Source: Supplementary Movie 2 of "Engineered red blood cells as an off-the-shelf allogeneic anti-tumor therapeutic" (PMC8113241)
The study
The authors make red blood cells into artificial antigen-presenting cells. In the mouse version, mouse red blood cells are chemically conjugated with an ovalbumin peptide (OVA) on MHC class I H-2Kb, the costimulatory ligand 4-1BBL and the cytokine IL-12. OT-1 cells are mouse CD8+ T cells whose receptor recognises this peptide-MHC complex.

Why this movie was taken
It is the engineered-cell condition of an in vitro live imaging test; a companion movie uses unmodified control red cells. Red: DyLight 650-labelled 4-1BBL protein on red cells immobilised on anti-TER-119-coated coverglass. Green: OT-1 cells, pre-activated for 2 days with anti-CD3/CD28 beads (then removed), labelled with an AF488 anti-TCRβ Fab. Single view, both channels overlaid; confocal, ×100 objective, 37 °C. Imaging began about 10 min after T cells were added, one image every 10 s for 15 min according to the methods; the file has 86 frames. No clock or scale bar is visible in the frames seen.

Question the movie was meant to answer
How do the T cells behave when they come down onto a layer of these red cells, and how are the green and red signals arranged relative to each other over time?

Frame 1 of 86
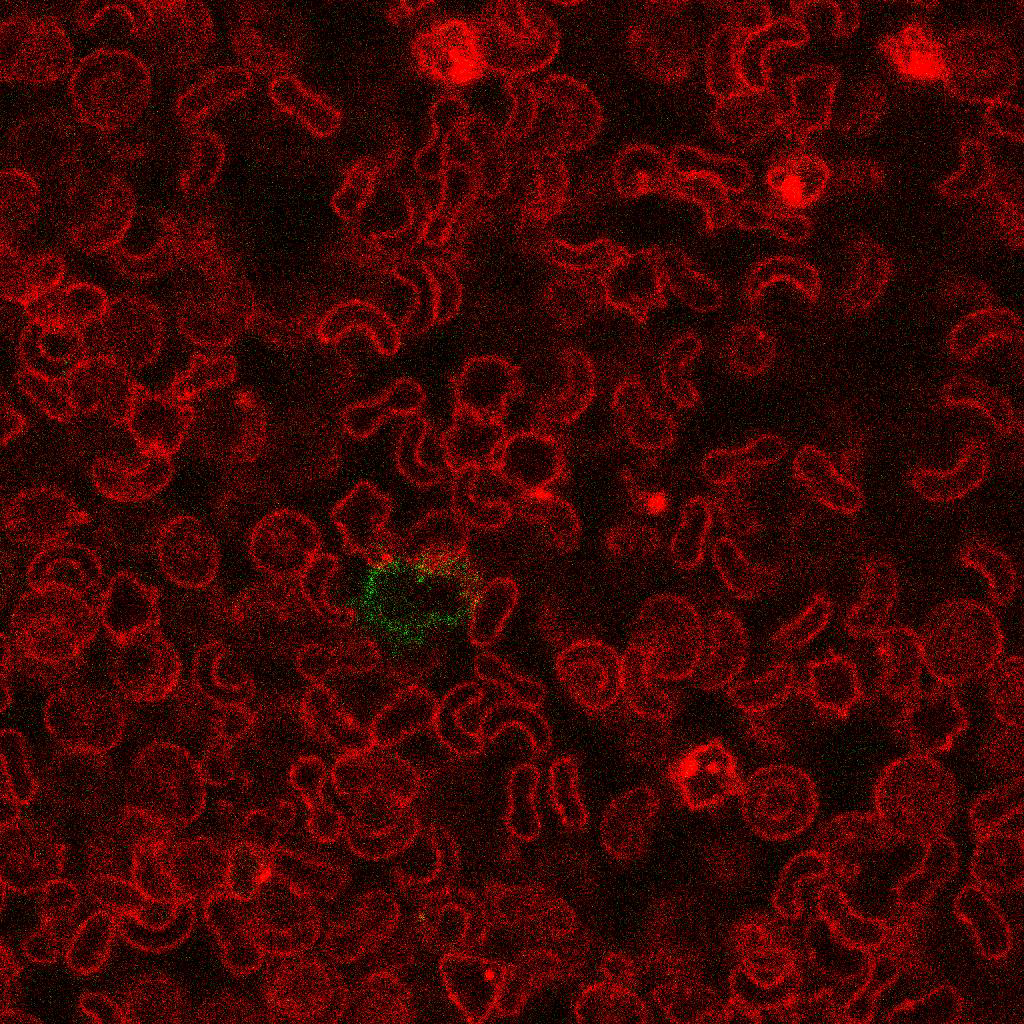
The engineered red cells act here as a carpet of artificial antigen-presenting cells. Having no nucleus or signalling programme of their own for this task, they passively display OVA peptide on H-2Kb for the OT-1 receptor, 4-1BBL for costimulation through 4-1BB (which activated CD8+ T cells upregulate), and IL-12. In other systems, a T cell that recognises peptide-MHC slows, spreads and gathers its receptors at the contact, forming a synapse. The experiment asks whether a soft, anchored red cell can support this, and whether TCR and 4-1BBL come together.

Labelled 4-1BBL traces the red cells' membranes, with dim interiors, as expected for surface coupling. Many cells keep flexible discoid forms, sectioned as rings, dumbbells and crescents; some are angular or crenated, and a few carry intense 4-1BBL clumps, probably aggregated protein or damaged cells.

One OT-1 cell is already among them, as expected about 10 minutes after addition. Its TCR forms a ragged, uneven rim around a dark interior, so the cell is irregular rather than round, probably spreading or probing. TCR and 4-1BBL overlap along the side pressed against neighbouring red cells, suggesting contact, though membranes stacked within the optical section could also overlap. One frame cannot show receptor recruitment or signalling.

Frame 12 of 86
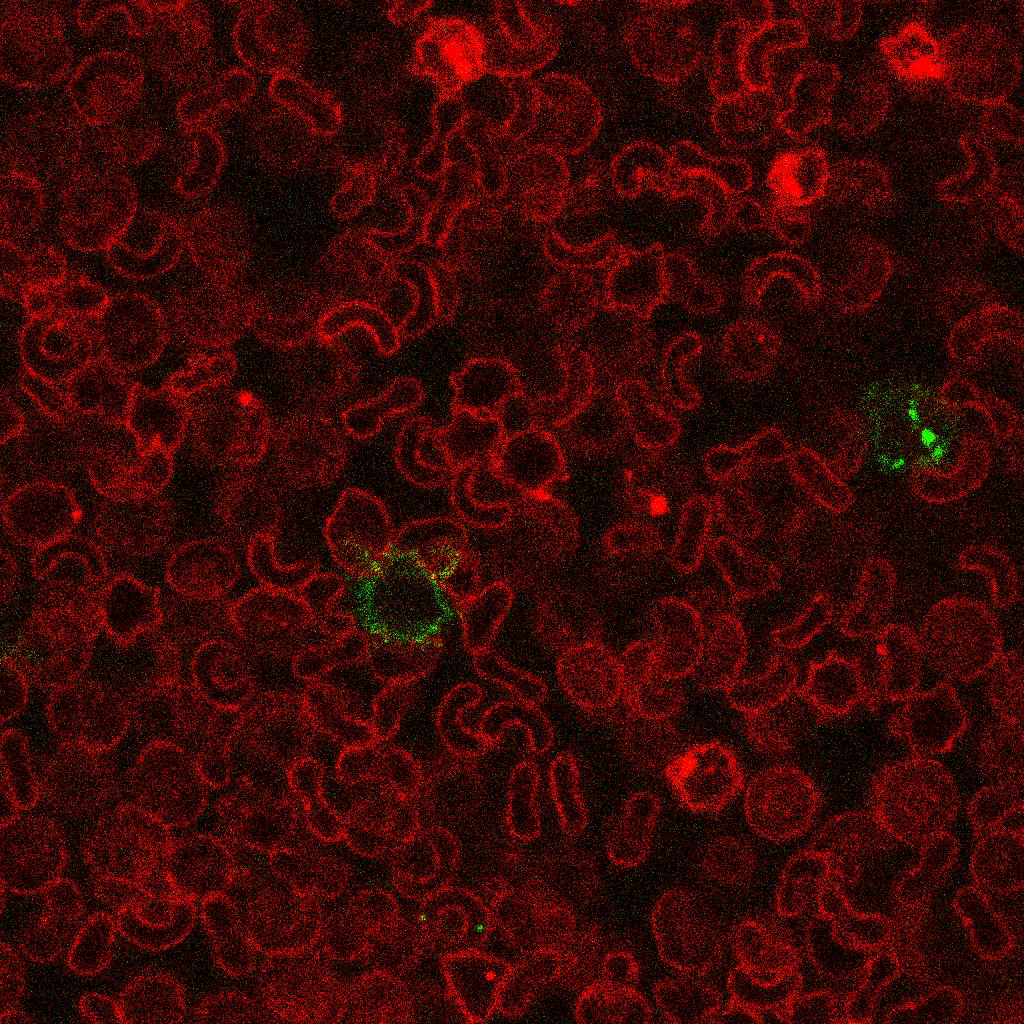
The first OT-1 cell holds its place for nearly two minutes but keeps remodelling its edge, as expected of a live T cell probing a surface it adheres to. Short TCR-bearing projections form and retract, and by now lobes reach between the red cells on the side where overlap was first seen. TCR and 4-1BBL coincide there in patches, while the opposite rim is mostly TCR alone. This fits close contact, but folded, stacked membranes could also raise the overlap. The body's smaller, rounder outline may be partly a change in focal level, since red-cell profiles shift across the field.

A second OT-1 cell lands in a gap between red cells at about one minute, its whole profile entering within 10–20 seconds. Its TCR is concentrated in bright clusters, first at one edge, then strung along the side facing adjacent red cells. The clusters were there on arrival, so they may be receptor capped or internalised after bead activation, or by Fab labelling. Their redistribution could reflect polarisation toward the red cells or simple cell rotation; 4-1BBL has not visibly gathered with them.

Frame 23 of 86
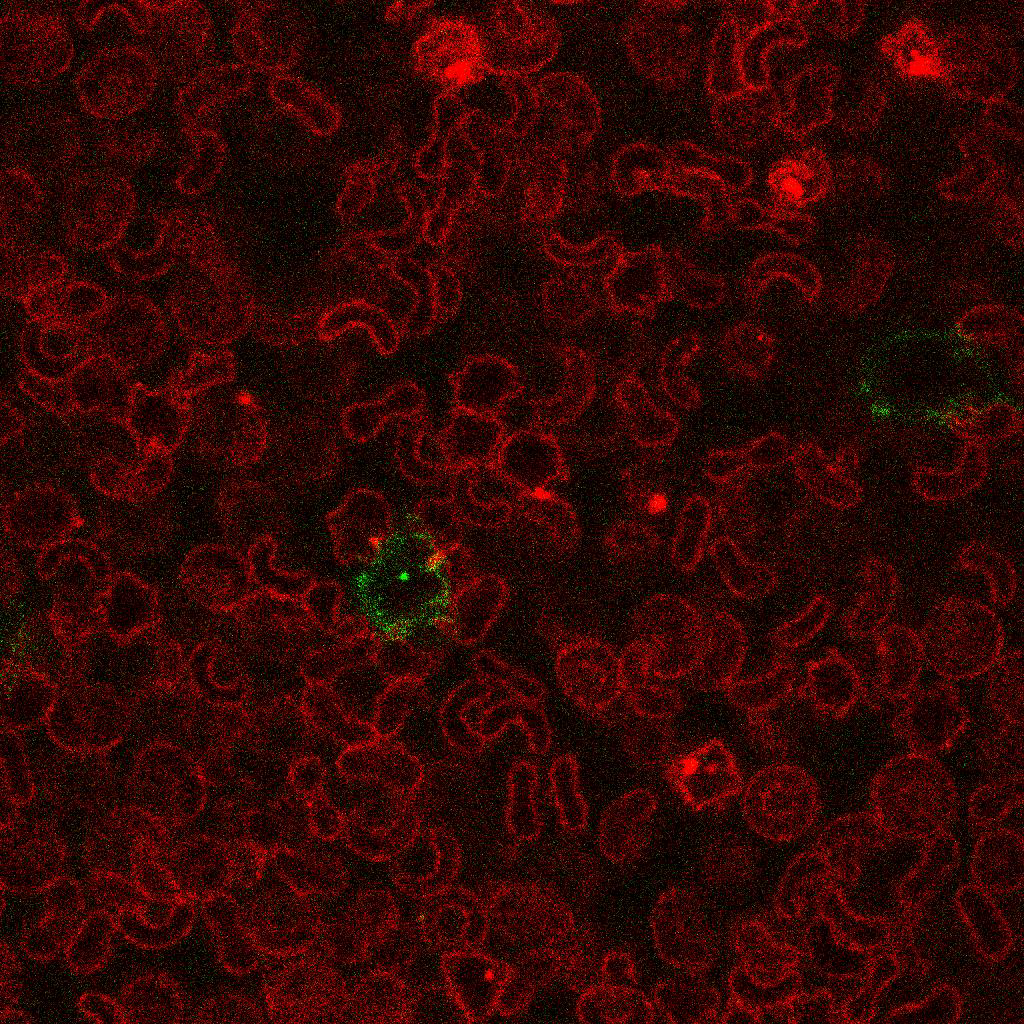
The first OT-1 cell is actively working its contact with the red cells. Over about a minute it pushes a TCR-bearing lobe around an adjoining red cell, then draws it back and rounds up in almost the same place, the repeated reach-and-retract expected of actin-driven probing by an adherent T cell. The adjoining red cell is bent and released as it does so.

4-1BBL now shows compact bright spots at this interface. One appears at about two minutes on the adjoining red cell's edge and persists; another, at the opposite shoulder, overlaps TCR by the end. 4-1BB on the T cell may gather its ligand there, but a pinched membrane or a clump already on the red cell would look similar, and bright clumps also sit on red cells far from any T cell. The first spot is TCR-poor, so enrichment is not uniformly shared. A bright TCR punctum late in the interval lies within the cell's outline, perhaps internalised receptor or a surface cluster seen en face.

The second OT-1 cell moves: within about 50 seconds both its ends shift by roughly two-thirds of a red-cell diameter past stationary red cells, and it presses into one of them. Its clusters dwindle to a broad, thin TCR rim, so it probably crawls and spreads into a new contact.

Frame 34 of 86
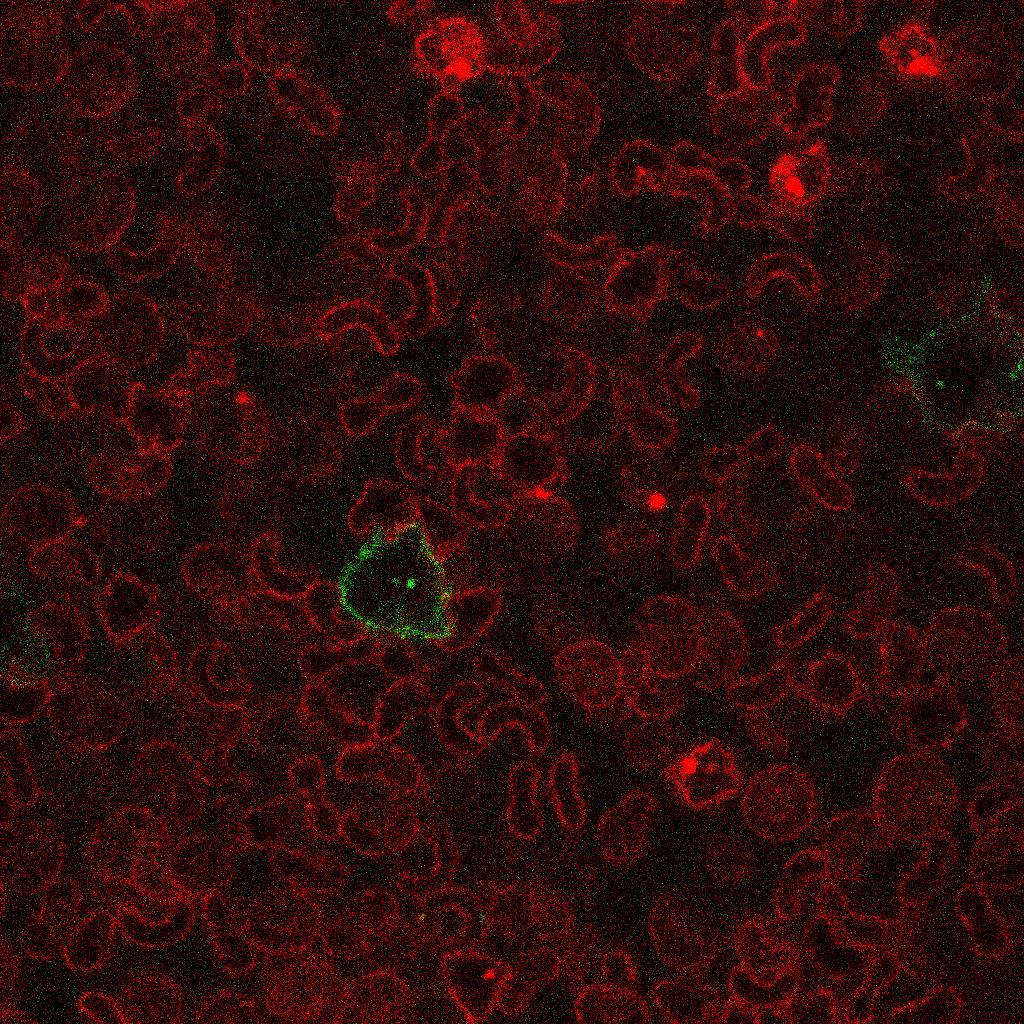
The first OT-1 cell stays anchored while remodelling its whole outline. Over nearly two minutes it goes from rounded to ragged, then briefly elongates with a hollowed flank against a neighbouring red cell, and ends angular, its corners wedged between red cells. This suggests actin-driven protrusion with adhesion at the corners, though red-cell crowding may also shape it.

TCR puncta persist well inside the rim, change position and at times number two or three. This favours endocytosed receptor over surface clusters seen en face. In Jurkat T cells TCR enters mobile vesicles within tens of seconds of activation, but is also internalised at rest (PMC5913236), so the puncta need not report engagement; Fab uptake could contribute.

The two 4-1BBL spots part company. The one at the opposite shoulder is lost within about 20 seconds. The one on the upper red cell drops out for about 20 seconds, returns, and stays on that cell's edge until it smears along the contact. It remains TCR-poor, so it behaves like a patch of red-cell membrane moved in and out of the section rather than a shared synaptic cluster.

The second OT-1 cell also changes shape repeatedly, ending with a TCR-rich lobe and a thin projection. A third shows only a diffuse TCR patch at the field's edge.

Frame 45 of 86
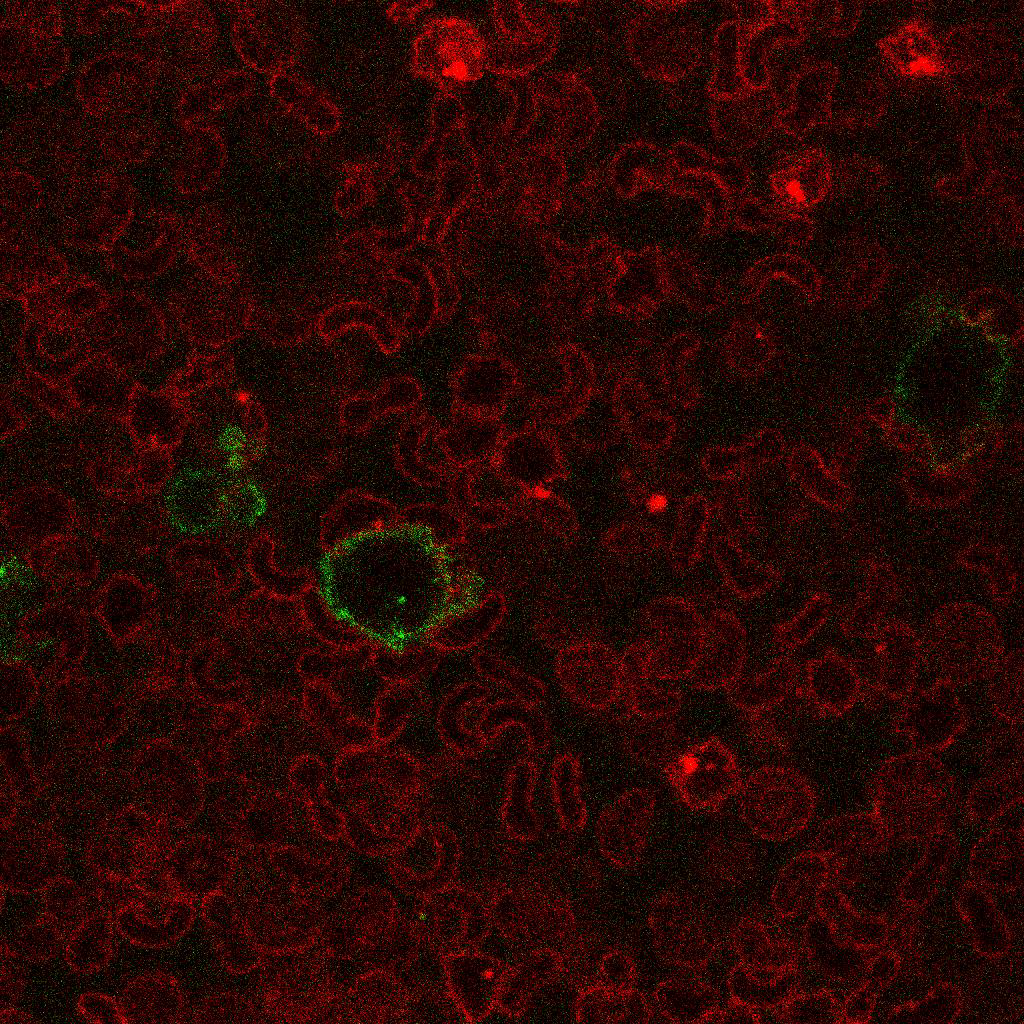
The first OT-1 cell contracts and then spreads again without leaving its site, so its adhesion to the red cells outlasts each change of shape. It narrows over the first minute, then sends a lobe and a short spike to the side away from its earlier contacts. It ends broader, with a new TCR-bearing lobe along a red cell on the opposite flank. Cycles of actomyosin contraction and protrusion probably drive this, though a changed section could add to the apparent growth. Internal TCR puncta persist, and overlap with 4-1BBL stays patchy. The compact 4-1BBL spot returns at the upper contact after about a minute, again on the red cell's edge and poor in TCR.

A cluster of small, hollow TCR-bounded spheres appears nearby within 10 seconds, then shows larger rounded profiles. This speed suggests arrival into the section; it could be a blebbing, perhaps dying T cell or its fragments, but killing by the red cells is not shown.

The second OT-1 cell comes almost fully into view as a thin-rimmed oval touching red cells at several points, with no lasting TCR cap.

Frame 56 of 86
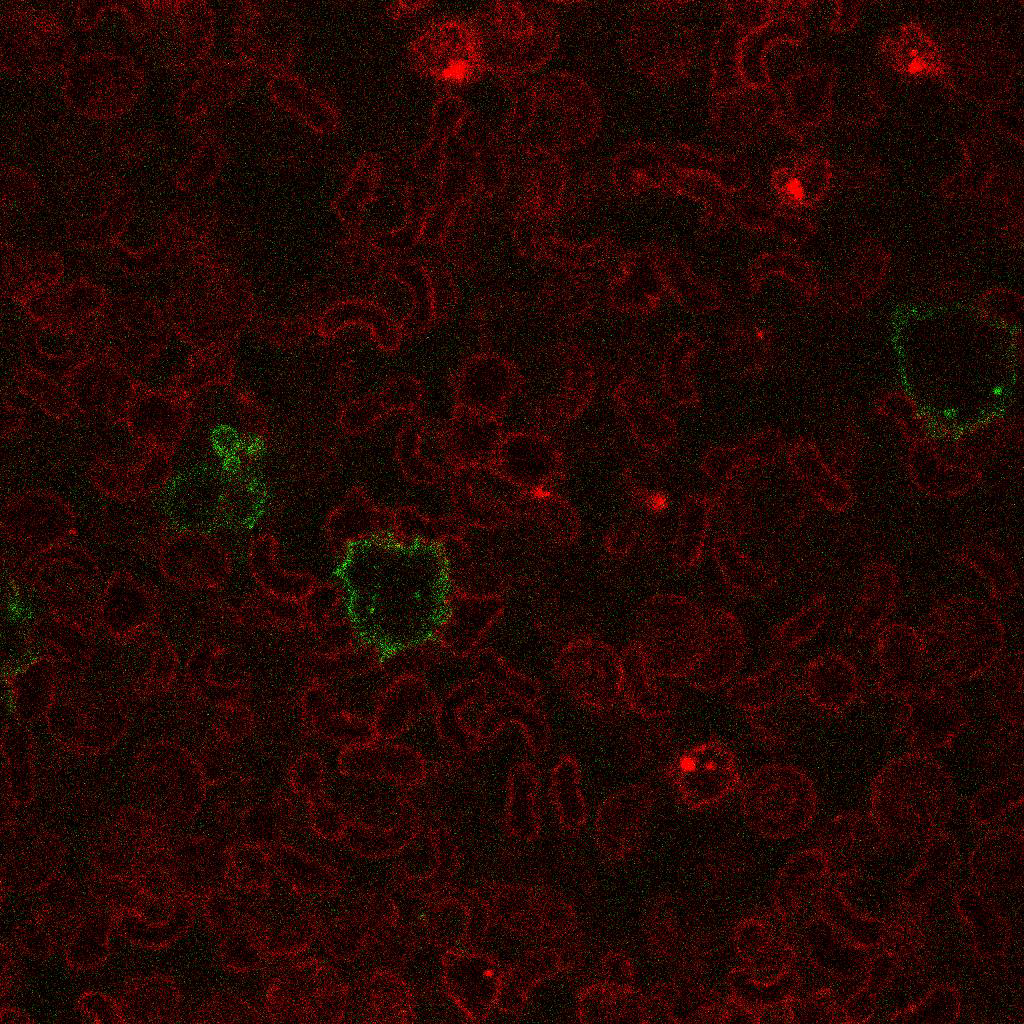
The first OT-1 cell pulls in again while keeping its place. Over nearly two minutes it withdraws the lobe it had laid along a red cell, and its broad oval body becomes compact and nearly square, with short TCR-bearing spikes at its corners. Actomyosin contraction against remaining attachments probably produces this shape. The 4-1BBL spot at the upper contact is lost, leaving thin, patchy overlap with TCR there and along one flank, so again no stable synaptic cluster forms.

Internal TCR puncta briefly number four or five, then become fewer and dimmer. The second OT-1 cell now shows similar puncta near and inside its thin rim, coming and going within tens of seconds. Mobile endosomes crossing the optical section would explain both; new, engagement-driven uptake is not shown.

The cluster of hollow TCR-bounded spheres stays beside a larger rounded body, rearranging only slightly. This favours an attached, blebbing T cell over drifting fragments, but its fate remains open.

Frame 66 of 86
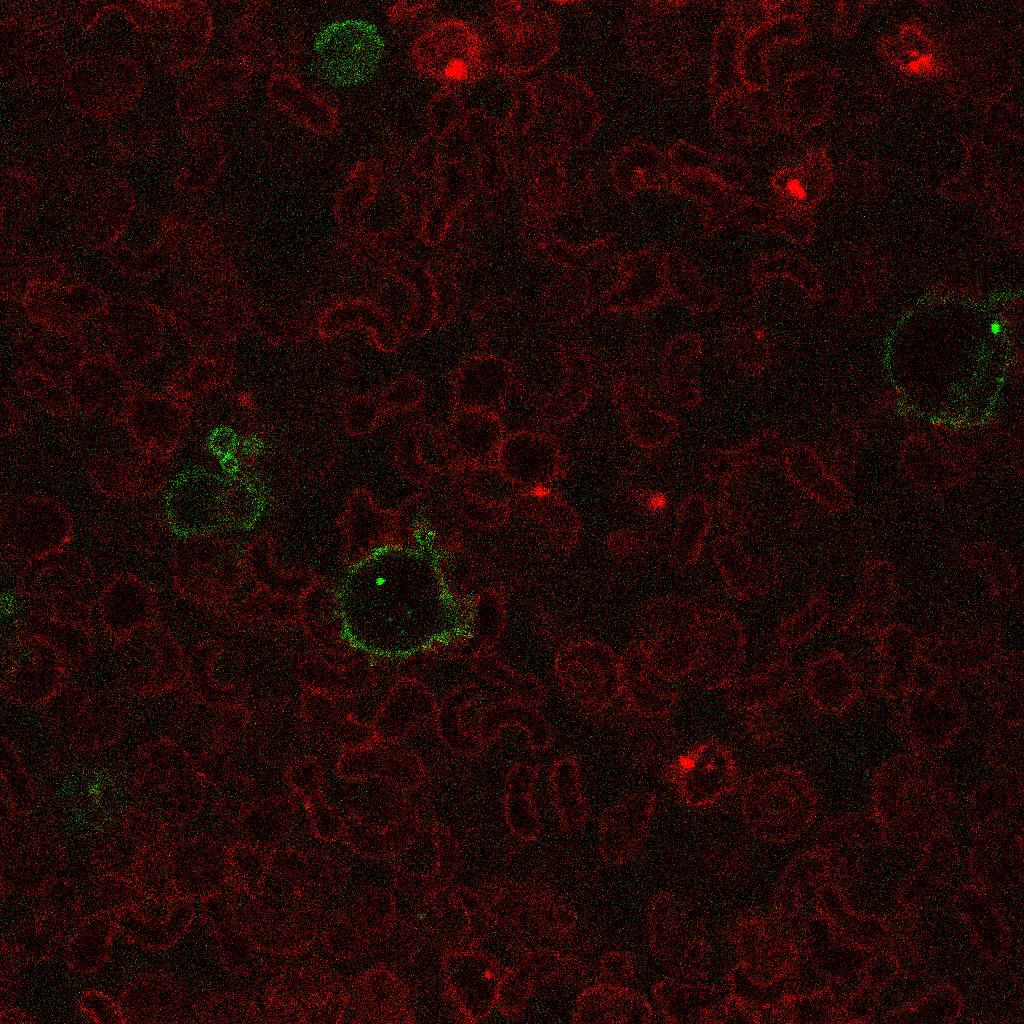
The first OT-1 cell runs through another full cycle of spreading and contraction without releasing the red cells. Within about 20 seconds it throws out TCR-bearing lobes and corners, stays broad with a hollowed edge, then pulls in to a compact oval. It ends with a smooth, round rim, a short beaded projection and a ragged lobe against red cells on one flank. TCR and 4-1BBL overlap patchily along that flank. At the upper contact, bright 4-1BBL gathers for nearly a minute where two red cells meet against the T cell, then is lost; TCR is not consistently concentrated there, and two membranes pressed together could account for the brightness.

One internal TCR punctum becomes much brighter than the rest and stays visible for roughly 50 seconds while shifting position. Endosomes probably merged or gathered there, although a bright vesicle entering the section would look similar. The second cell also carries bright, changeable puncta near its thin rim.

A smaller TCR-covered disc appears within 10 seconds, fades and returns among distant red cells, and a fainter patch emerges elsewhere. Both are probably the caps of T cells descending and not yet firmly attached. The blebbed cell keeps its spheres and rounded body.

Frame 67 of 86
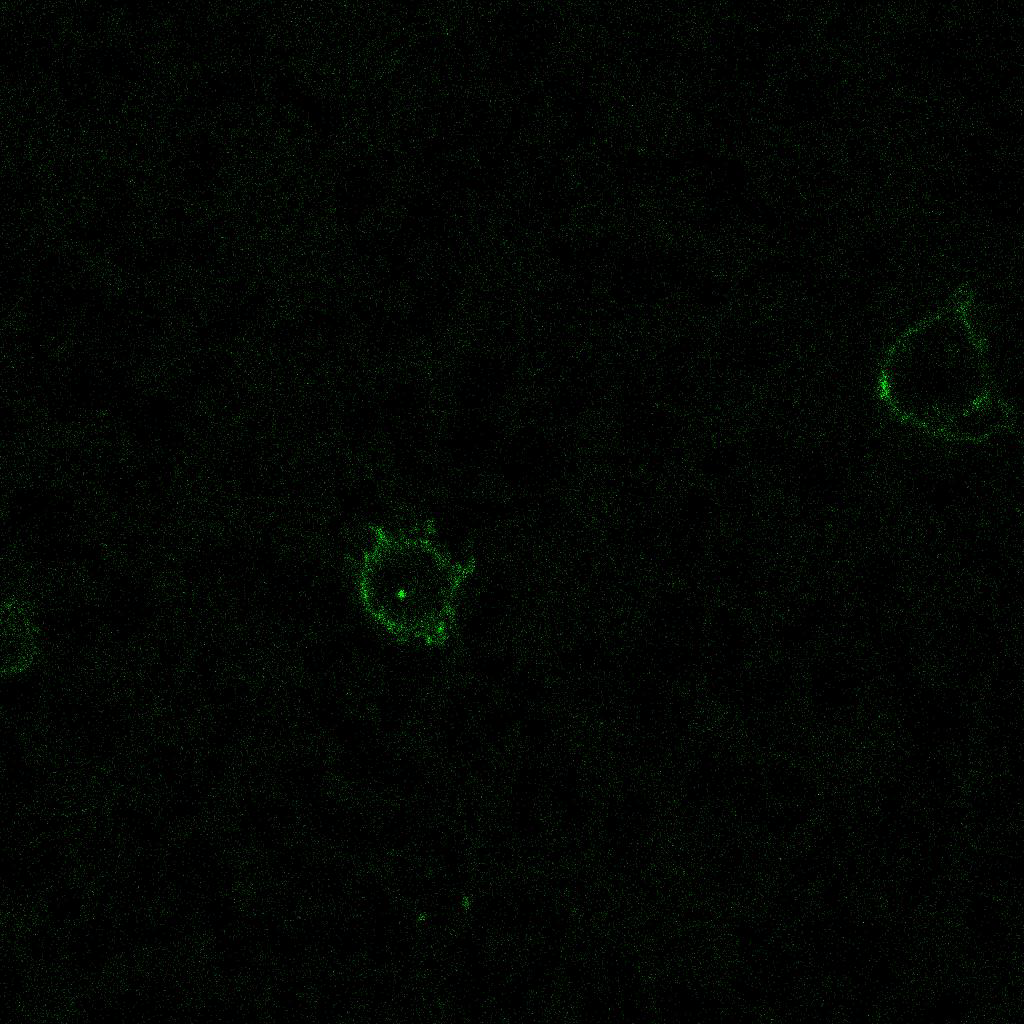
The OT-1 cells outlast a sudden loss of all 4-1BBL signal, which cannot be red cells detaching or dying. Every red cell and even the dense 4-1BBL clumps vanish within one interval, so the section has probably jumped off the red-cell layer, or the channel dropped out. TCR–4-1BBL overlap cannot be judged here.

The first OT-1 cell remains in nearly the same place, now a smaller TCR ring with short spikes around it and one internal punctum, probably the bright vesicle seen before. The second becomes teardrop-shaped, with a pointed projection and a new TCR patch on its rim. Real protrusion and a different level through each cell would look alike, so neither change demonstrates contraction or receptor recruitment.

The blebbed cell and distant TCR-covered disc are missing, which supports a focal shift. An upward shift should have enlarged a descending cell's profile, so my earlier "descending cap" reading of the disc is now less certain.

